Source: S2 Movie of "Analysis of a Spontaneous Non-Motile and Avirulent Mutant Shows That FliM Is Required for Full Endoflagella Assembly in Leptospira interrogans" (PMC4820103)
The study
The authors compare three L. interrogans serogroup Australis strains: 702, a dog isolate carrying a mutation in the flagellar gene fliM; 733, a closely related dog isolate used as the wild-type reference; and 702 carrying a plasmid with an intact fliM gene. They examine cell shape, movement, flagella and virulence. Leptospira have periplasmic flagella, inside the cell envelope.

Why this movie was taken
It is part of the basic description of the strains in liquid culture. The caption does not name the strain; from the order of the movies and the look of the cells it is most probably the wild-type reference, 733, but this is not certain. Live mid-log cells are seen by dark-field microscopy: bacteria appear bright on black, with no fluorescent marker. Single panel, 230 frames; frame interval not stated. Methods mention imaging with or without 1% methylcellulose; which applies here is not stated. Scale bar 10 µm.

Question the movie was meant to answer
What shape do the cells and their ends have, and how, if at all, do the cells move?

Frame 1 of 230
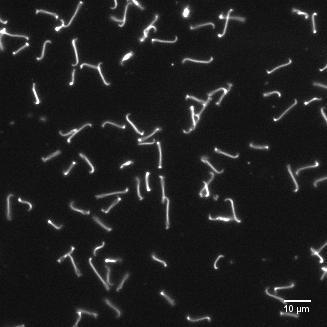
These Leptospira are thin spirochetes whose motors lie inside the envelope: in other work, one periplasmic flagellum anchors near each pole and lies between the outer membrane and the tightly coiled cell body. Each motor rotates its filament against the body, and the stiff, coiled filament bends the pole it occupies. In swimming cells the leading end typically forms a spiral and the trailing end a hook, while two hooks or two spirals usually mean little net travel. FliM belongs to the motor's cytoplasmic switch ring, which helps assemble the flagellum and set its rotation, so end shape and motion together report whether the motors are built and turning.

Here most cells are slender rods, roughly 5 to 12 µm long, with a fairly straight middle and one or both poles bent into hooks; the fine body coil is not resolved. Many poles scatter as a compact bright knob, probably a hook or spiral viewed along its axis. Curved ends on so many cells suggest that most carry polar filaments, as expected of a wild-type strain. Most cells are separate, while a few cross or touch end to end, possibly recently divided pairs or chance contacts. One still frame cannot show whether the motors are rotating.

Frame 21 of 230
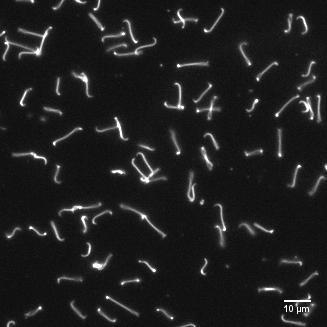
The cells' poles are moving. In an isolated cell that hardly shifts, both ends pass from open hooks to compact knobs on a nearly straight body, which fits curved ends turning about the long axis and supports the earlier reading of knobs as hooks or spirals seen on edge. Turning periplasmic motors are the likely cause, though passive rolling could add to it, and sampling hides direction and speed.

Travel is uneven. Many cells shift leftward only a few micrometres, much as nearby inert specks do, so that part is drift. At upper right, however, one cell that starts crossed over a neighbour pulls free within the first few frames, curves round and advances about 14 µm across that drift, its straighter pole leading and its hooked or knobbed pole trailing, so it is probably swimming; the motors of cells that stay put may be working against each other.

Crossing cells reorient and several disengage, suggesting transient contacts. One end-to-end pair stays joined while hinging at its junction, consistent with daughters late in division or with adhesion.

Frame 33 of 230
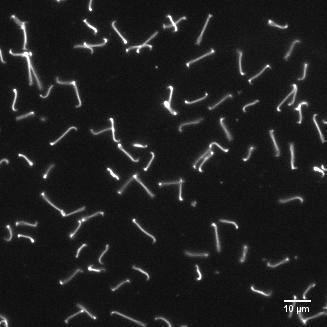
The cells are driving themselves in different directions, and their contacts form and break as they do. The longest end-to-end pair comes apart: one partner mostly drifts, while the other pivots and travels roughly 8-10 µm away until it touches a new neighbour. Another end-to-end pair also separates. These partners could be daughters completing division or cells releasing a chance contact; the separations do not decide. A nearby tangle of several cells also disperses, with one member moving against the drift shown by most inert specks, which strengthens the case for active swimming.

Other cells turn without travelling. An isolated cell left of centre shifts only about 1 µm while its poles repeatedly alternate between hooks and knobs, probably because its two periplasmic motors are producing opposing thrust. An L-shaped pair and a T-shaped pair hinge but hold together, so some contacts last longer, perhaps through adhesion or hooked poles catching.

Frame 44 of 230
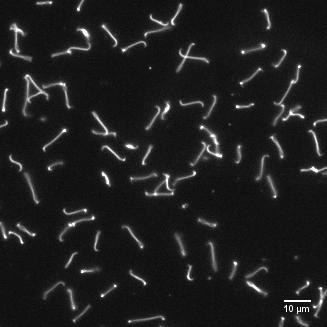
Some cells are converting motor rotation into travel while others are not, and the travelling cells remake the contacts. The clearest swimmer is a cell in the upper middle: it runs roughly 10 µm mainly along its long axis, across the specks' 2-3 µm drift, and ends up crossing a neighbour. Such collisions show that at least some tangles form by chance rather than through incomplete division. An end-to-end pair at lower left also parts early, and one partner moves well beyond the drift while the other stays nearly in place.

Near the left edge, two cells sharing a pole close and reopen like a hinge as a short cell bridges them; the nearby L-shaped pair drifts intact. Their lasting junctions could be adhesion, caught hooks or late division. An isolated cell below them only drifts while its poles alternate between hook and knob, again consistent with turning motors whose thrusts probably cancel.

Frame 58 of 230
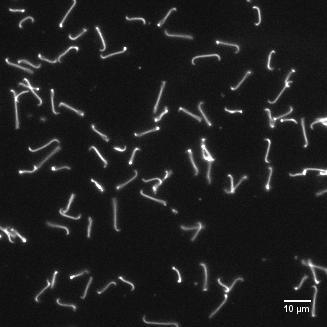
Swimming and pole rotation are still bringing cells together and pulling them apart, and the contacts now look more like chance meetings than unfinished division. Just above the centre, two separate cells meet, slide into line, stay joined end to end, then part by this frame. The crossed pair in the upper middle also passes through pole-to-pole contact before separating. One partner then runs steadily along its straight long axis, about 15 µm beyond the roughly 4 µm leftward drift, while the other makes slight progress against the drift. So an end-to-end pair need not be two daughters, although late division remains possible for others.

The L-shaped and T-shaped pairs that seemed durable have also come apart, so their junctions were reversible, perhaps caught hooks or weak adhesion. Near the centre, several short isolated cells mainly drift while their poles switch between hook and knob, still consistent with turning motors that produce little net thrust.

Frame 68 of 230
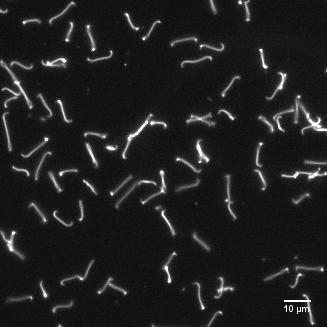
Swimming cells are assembling multicell contacts from separate individuals, which further weakens incomplete division as the general explanation for joined cells. Near the centre, a long cell advances about 10 µm across the leftward drift (up to about 4 µm), meets a short cell, then overlaps another neighbour along its length. That group contacts a fourth, previously separate cell pole to pole, forming a chain. Nearby bodies may swim into alignment or stick weakly; the frames do not separate these.

Below them, a straight swimmer slips out of a pole-to-pole contact and travels about 11 µm partly against the drift, its rear pole hooked and its front pole nearly straight. This asymmetry fits the known spiral-front, hook-rear swimming form, although a front spiral is not resolved, and suggests that its polar motors are working together. Lower down, a T-shaped pair separates and one partner moves on to join a short cell end to end. Several isolated cells mostly drift while their hooks reorient, so rotation is still often not yielding travel.

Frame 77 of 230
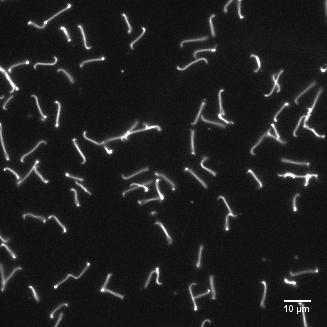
The cells keep exchanging partners as polar motors pivot and push them, so joining and release occur side by side. Right of centre, the crossed pair opens into a V and then parts, while a previously isolated cell moves about 7 µm and touches a short neighbour pole to pole. Just below, two overlapping cells disengage. Farther right, an end-to-end pair separates, and the upper partner turns and moves about 4 µm away from it into another group.

The central chain, by contrast, grows to nearly 30 µm: its lower member swings into line, and a separate cell joins at the left end. This lengthening is recruitment and realignment, not growth. Weak adhesion or interlocking coiled bodies could hold it, but neither is resolved. A lower pair folds from nearly straight to an inverted V without parting, so its junction is flexible; late division or attachment remain possible. Other isolated cells still mainly reorient their hooks.

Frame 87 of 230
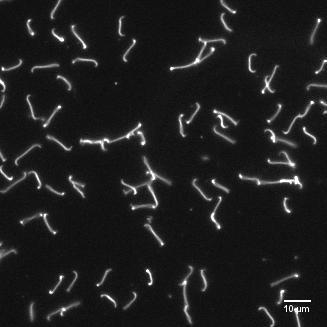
The polar motors keep reshuffling the cells, with gathering and release running together. In the upper centre, four separate cells become one branched group: one moves down across its neighbour, and another appears to shift about 7 µm against the leftward drift, so drift alone cannot have assembled it. At right, one member leaves a tangle and meets a neighbour pole to pole, while the cluster below closes on a separate cell and joins it end to end.

Low in the field, three hinged pairs part, including the folded inverted V. Its flexible junction was therefore not permanent, though late division is still possible for that pair.

The central chain shortens from about 28 to 23 µm as its left part thickens and its right end folds down. Its members are probably sliding alongside each other, which favours weak, yielding contact over fixed end-to-end links. Many isolated cells still mainly drift while their hooks reorient, so turning poles often yield little travel.

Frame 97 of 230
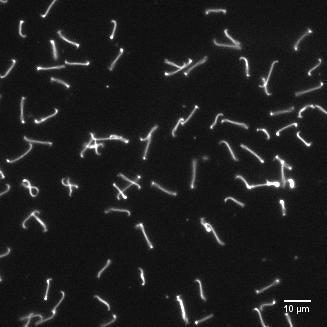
Individual motors now pull apart groups that had only just formed, so membership lasts only as long as the cells' pushing and weak contacts allow. The branched cluster below the chain breaks up: its upper cell backs out of the junction and advances about 7 µm along its long axis, across the roughly 3 µm leftward drift. Its rear pole is hooked or knobbed and its front fairly straight, again matching the known swimming asymmetry. It reaches the cell at the chain's right end, which leaves with it as a new hinged pair, while the rest of the chain folds into a branched knot.

The four-cell group above also loosens, and one member travels about 5 µm against the drift to meet another neighbour.

At the left edge, crossing cells now outline a figure-eight, and a lower pair folds together and shows a loop. These are probably large polar hooks overlapping in projection, though whether the hooks interlock is unresolved. Many separate cells still mostly drift.

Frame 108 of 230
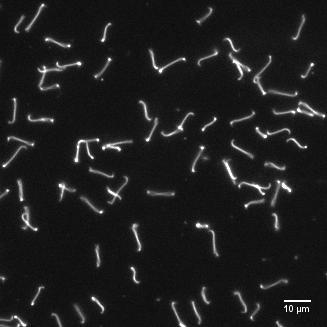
Active cells are still swapping partners, and one new pair shows how bodies gather side by side. Right of centre, a cell leaves a chain, meets a hooked neighbour end to end, then the two slide together: the joined length falls from about 15 to 9 µm, leaving one thicker rod. Thrust along the body and weak, slippery surface contact could do this; a fixed division site could not.

In the upper left, a straight cell drives about 10 µm along its long axis, across the roughly 3 µm leftward drift, through an end-to-end pair to the cell beyond. At upper right, another cell runs lengthwise with the drift but faster, reaching a neighbour's pole. Meanwhile the central knot splits in two.

At the left edge, the figure-eight unwinds, so its loops were reversible bends. A short isolated cell near the centre passes from hooks through an S to near straight while mostly drifting, again consistent with turning motors whose thrusts cancel.

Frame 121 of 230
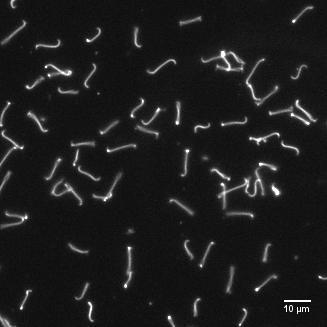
The motors are now undoing contacts they had only just made. Right of centre, the pair that slid together into one thicker rod lengthens, then comes apart into two separate cells. Side-by-side alignment is therefore reversible, supporting weak, slippery contact. The four-armed group near the centre-left also disperses: one cell crosses it and leaves along its long axis, while another departs the opposite way.

A separate cell runs about 13 µm, mainly lengthwise and partly against the up to 3 µm leftward drift, over a short neighbour that mostly drifts. A V-shaped pair in the upper centre parts when one partner moves away about 11 µm. Gathering continues elsewhere: below the centre, a cell travels about 9 µm lengthwise to meet a previously separate cell pole to pole, and at upper right independent cells assemble into a branched cluster.

An isolated cell at far right passes from knobbed rod to S while mostly drifting. The left-edge loop opens into a V, so it was another transient bend or overlap.

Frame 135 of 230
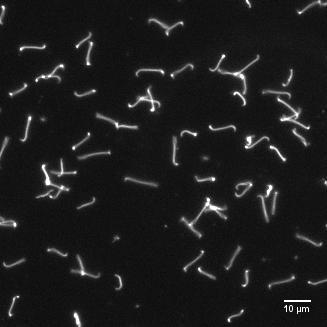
Some cells now turn motor rotation into sustained travel while the partners they leave or meet merely drift. Left of centre, the long member of a hinged pair pulls free and, swinging gradually through about 70°, runs about 11 µm against the roughly 4 µm leftward drift; its short partner moves with the drift alone. At the top, a separate cell swings round and advances against the drift until it meets a drifting neighbour pole to pole. Low in the field, an end-to-end pair parts and its long partner turns into a separate cell, moving about 10 µm beyond the drift.

Contacts remain fluid: left of centre, two separate cells cross, then slide out into an end-to-end pair, the reverse of the earlier overlap, again favouring slippery contact over unfinished division. Nearby, separate cells gather into a crossed group.

One pair right of centre stays joined and mostly drifts while its short member appears curled into a tight, bright loop, perhaps a caught or folded pole. Isolated cells still alternate hooks and knobs with little travel.

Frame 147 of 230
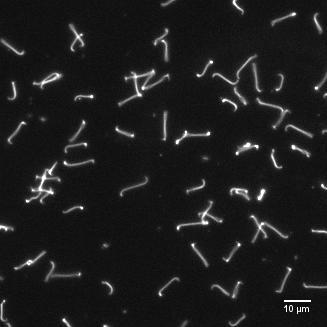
The clearest link yet between pole shape and travel appears just right of centre. One cell hooked at both poles makes little headway, then its leading pole straightens while its rear stays hooked or knobbed, and it surges about 6 µm to a drifting short cell, touching it pole to pole. This fits a switch from opposed to cooperating motors, perhaps by one motor changing direction, though no front spiral is resolved and the surge partly follows the up to 5 µm leftward drift. Its vertical neighbour runs about 9 µm lengthwise across the drift, straight pole first and knobbed pole behind.

Contacts keep turning over. The three-armed group at upper right loosens as its lower member turns away, its tip still close to the junction; the hinged pair left of centre parts, and two separate cells join the crossed group above into a zigzag. Low at right, two parallel cells cross and a third swims in.

The pair with the curled member still only drifts, a longer-lasting contact that could be adhesion, tangling or late division.

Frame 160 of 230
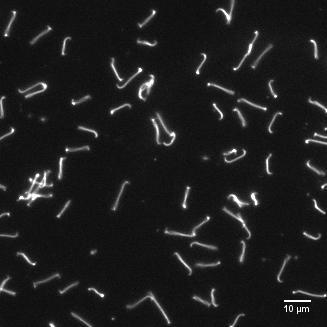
The motors are undoing several contacts built up earlier while swimming cells make others. The zigzag group in the upper centre breaks up, leaving separate cells and one looped tangle. The crossed pair at upper left slides out end to end before parting. Below centre, two branched trios each shed one cell, again favouring weak, slippery attachment.

Gathering is active too. At upper right, a separate cell turns and moves about 14 µm, well beyond the roughly 5 µm drift, to line up with another as a 15 µm chain. At the bottom, a long cell swims in and meets a drifter pole to pole, and a long cell at left joins the branched cluster, which becomes more compact.

The curled-member pair now resolves as two adjacent cells, the longer hooked at both poles; the tight loop was probably partly overlap. Just below, a short cell shrinks to a bright spot and lengthens again, probably tilting end-on, so reorientation is three-dimensional.

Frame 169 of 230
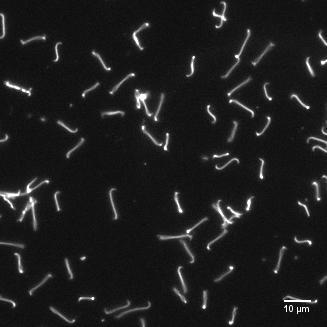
The poles of single cells are probably turning relative to each other, even in cells that hardly travel. Right of centre, the long-lasting curled-member pair finally opens a gap and both cells mainly drift. The longer one changes from a C, with both hooks on the same side, to an S. A rigid body rolling on its axis could do this only if its two hooks pointed in different directions, and then they should look foreshortened in at least one of the shapes. Here both hooks look deep in the C and in the S, which favours independently driven polar motors, with rolling of the body as well. The parting rules out permanent attachment but not completed division.

Elsewhere motors produce travel. A separate cell below centre runs about 9 µm relative to the roughly 4 µm leftward drift, and against it, to a branched group. Another farther up swings through a large angle while moving about 7 µm against it.

Side-by-side sliding works both ways: the upper-left hairpin closes into one thick, bright rod, while the inverted V at the bottom flattens and its long partners slip alongside each other. The compact cluster at left splays into looser branches even as a neighbour joins it.

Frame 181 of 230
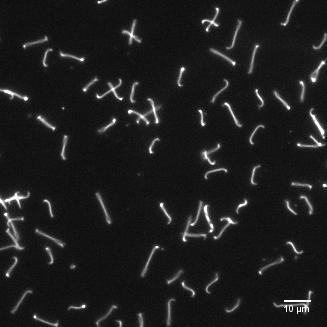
The motors are making some cells change partners within a few body lengths. At upper right, the end-to-end chain loses its lower cell, which drops away and takes an S form. Meanwhile a separate cell from below advances about 12 µm, against the downward part of the 3-5 µm drift, meets the remaining member pole to pole, then also parts. Such an exchange must be chance contact, not division.

Near the centre, a long cell leaves a short neighbour that only drifts, and drives about 8 µm up through the group above. From the T-shaped group lower down, the long cell slides out and travels about 13 µm, faster than the drift.

The curled-member pair stays apart. Its short cell is met by a cell rising or sinking into focus, while its former long partner drifts and returns from S toward C, supporting the view that its poles turn independently.

The thick rod at the left edge opens to a loop, then lengthens, so its side-by-side alignment is reversible too.

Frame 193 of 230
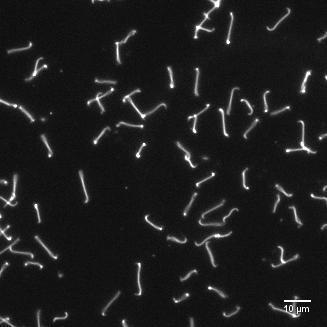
Swimming cells again meet partners that only drift, and one pair shows the full slippery sequence. At the top, a crossed pair closes into an inverted V, its cells lie side by side, then slide out into a hinged end-to-end pair. Motor thrust with weak surface contact explains this better than a fixed division site.

At lower right, a cell advances lengthwise about 11 µm relative to the roughly 5 µm left-and-down drift until it meets an S-shaped drifter. Right of centre, another reaches a drifting short cell pole to pole, then slides into a T. At upper left, two separate cells meet and cross, only one outrunning the drift. Above the centre, an isolated cell swings through roughly 120° while travelling, so cells can steer without contact, probably by unbalanced thrust at the poles.

The former curled-pair cell merely drifts. Both its hooks flip sides, then it passes through an S to a knobbed rod, fitting body rolling plus independently turning poles.

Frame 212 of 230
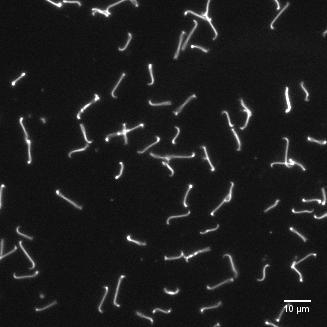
A few strong swimmers still do most of the remaking of contacts. Right of centre, a long hooked cell runs lengthwise into a straight neighbour, slides along it into an inverted V, then pulls clear. It travels roughly 20 µm beyond the 4-9 µm left-and-down drift before touching a shorter cell pole to pole, one of the longest runs so far. Brief contact therefore need not stop the motors' thrust, and attachment is again weak.

The former curled-pair cell lies pole to pole with a longer cell at first, then the two part and it goes on drifting, its hooks alternating between C and S. Its neighbour to the right does the same until another long cell advances about 10 µm relative to the drift and meets it. This contrasts travel with pole turning that yields none, probably cooperating versus opposed motors.

At far left, one member of an end-to-end pair swings away and joins a separate cell, another partner exchange that division cannot explain. The three-cell T at right stays together and drifts, with a small loop at its junction, so caught hooks or adhesion may hold some groups longer.

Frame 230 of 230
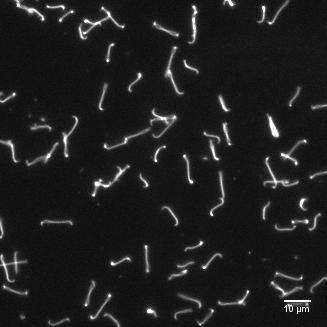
The cells are still swimming, turning and sliding over one another to the end, although specks now drift about 6-10 µm left-and-down. Near the centre, the strong swimmer of the last interval slips free of the shorter cell it had reached, turns and runs upward against the drift, roughly 17 µm relative to the fluid, with the same straight pole still leading and its rear hooked. It brushes an S-shaped drifter, then joins two cells that had met, lain side by side and crossed open.

At right, a thick bright rod opens into two crossed cells, then closes again; near the top, two parallel cells slide out end to end. These reversals again favour weak, slippery contact. The T-shaped group mostly drifts intact, so some contacts last longer for reasons unresolved.

The S-shaped cell becomes a C while only drifting; in other work, cells with matching ends likewise keep rotating without travelling (PMC7225975). Overall, hooked poles, turning ends and directed runs indicate working periplasmic flagella in many cells, as expected of 733, but do not identify the strain.

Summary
*Leptospira* move by turning periplasmic flagella, one near each pole, against the coiled cell body; in other work, travel requires a spiral front and a hooked rear, while cells with matching ends keep rotating but pause (PMC7225975). Here the slender cells carried hooked or knobbed poles at frame 1, and by frame 21 those poles were changing shape. Throughout, two behaviours ran side by side. Many cells mainly drifted while their ends alternated between hooks and knobs, probably because their motors opposed each other: over any 12 frames, half of the tracked cells and small groups stayed within 2 µm of the common drift. About a third outran it by more than 4 µm, and strong swimmers covered about 7–20 µm in an interval, with the longest runs by frames 58, 212 and 230.

Swimmers met drifters, crossed, slid alongside and left again. A central chain recruited separate cells to nearly 30 µm (frames 68–77), then broke into knots and dispersed by frame 121. Partner exchange, clear by frame 181, shows that many contacts were chance meetings. Swimming continued to frame 230, with no overall change in behaviour.

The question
The movie answers partly. Cells are slender rods about 5–12 µm long, mostly with one or both ends hooked, giving C, S or one-hooked outlines (frames 1, 108, 169); compact knobs are probably hooks or spirals seen along their axis. Many cells are motile: hooks swap sides faster than the frames can follow, and some cells run against the drift (frames 135, 212, 230). One cell surged after its leading pole straightened (frames 135–147).

The body coil, front spirals and flagella are not resolved, rotation sense is hidden, and speeds cannot be given without a frame interval. Of the companion movies, one shows long, often chained, straight-ended cells, none of which outran the drift by 4 µm in 12 frames; the other shows hooked swimmers like these. So this strain is unlike the straight-ended one, presumably mutant 702, but wild-type 733 and complemented 702 cannot be told apart here.

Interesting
First, side-by-side contact looks slippery. Pairs shortened into one thick rod, then slid out or separated (frames 97–121, 181–193). This could mean weak outer-membrane adhesion with thrust along the body. I am fairly sure of the sliding, unsure of the cause; differently labelled cells, with surface proteins stripped or motors stopped, would test it.

Second, many cells turn their poles without travelling, while some start to run. In several cells both hooks reach nearly full depth in C and in S outlines (frames 160–212 for one), which rolling of a rigid body cannot give, so the poles probably turn separately. How the motors are coordinated is unknown; a diffusing chemotaxis signal may be too slow across such a cell (PMC7225975). Switching rests on few cells. High-speed tracking of both poles, with and without chemotaxis mutations or added viscosity, would test it.

Third, some groups outlast others: the T-shaped group stayed together over frames 193–230, with a loop at its junction by frame 212. Caught hooks, adhesion or late division could hold it. I am unsure, since overlap can mimic a loop. Three-dimensional imaging, membrane dye and contact lifetimes in straight-ended mutants would separate these.

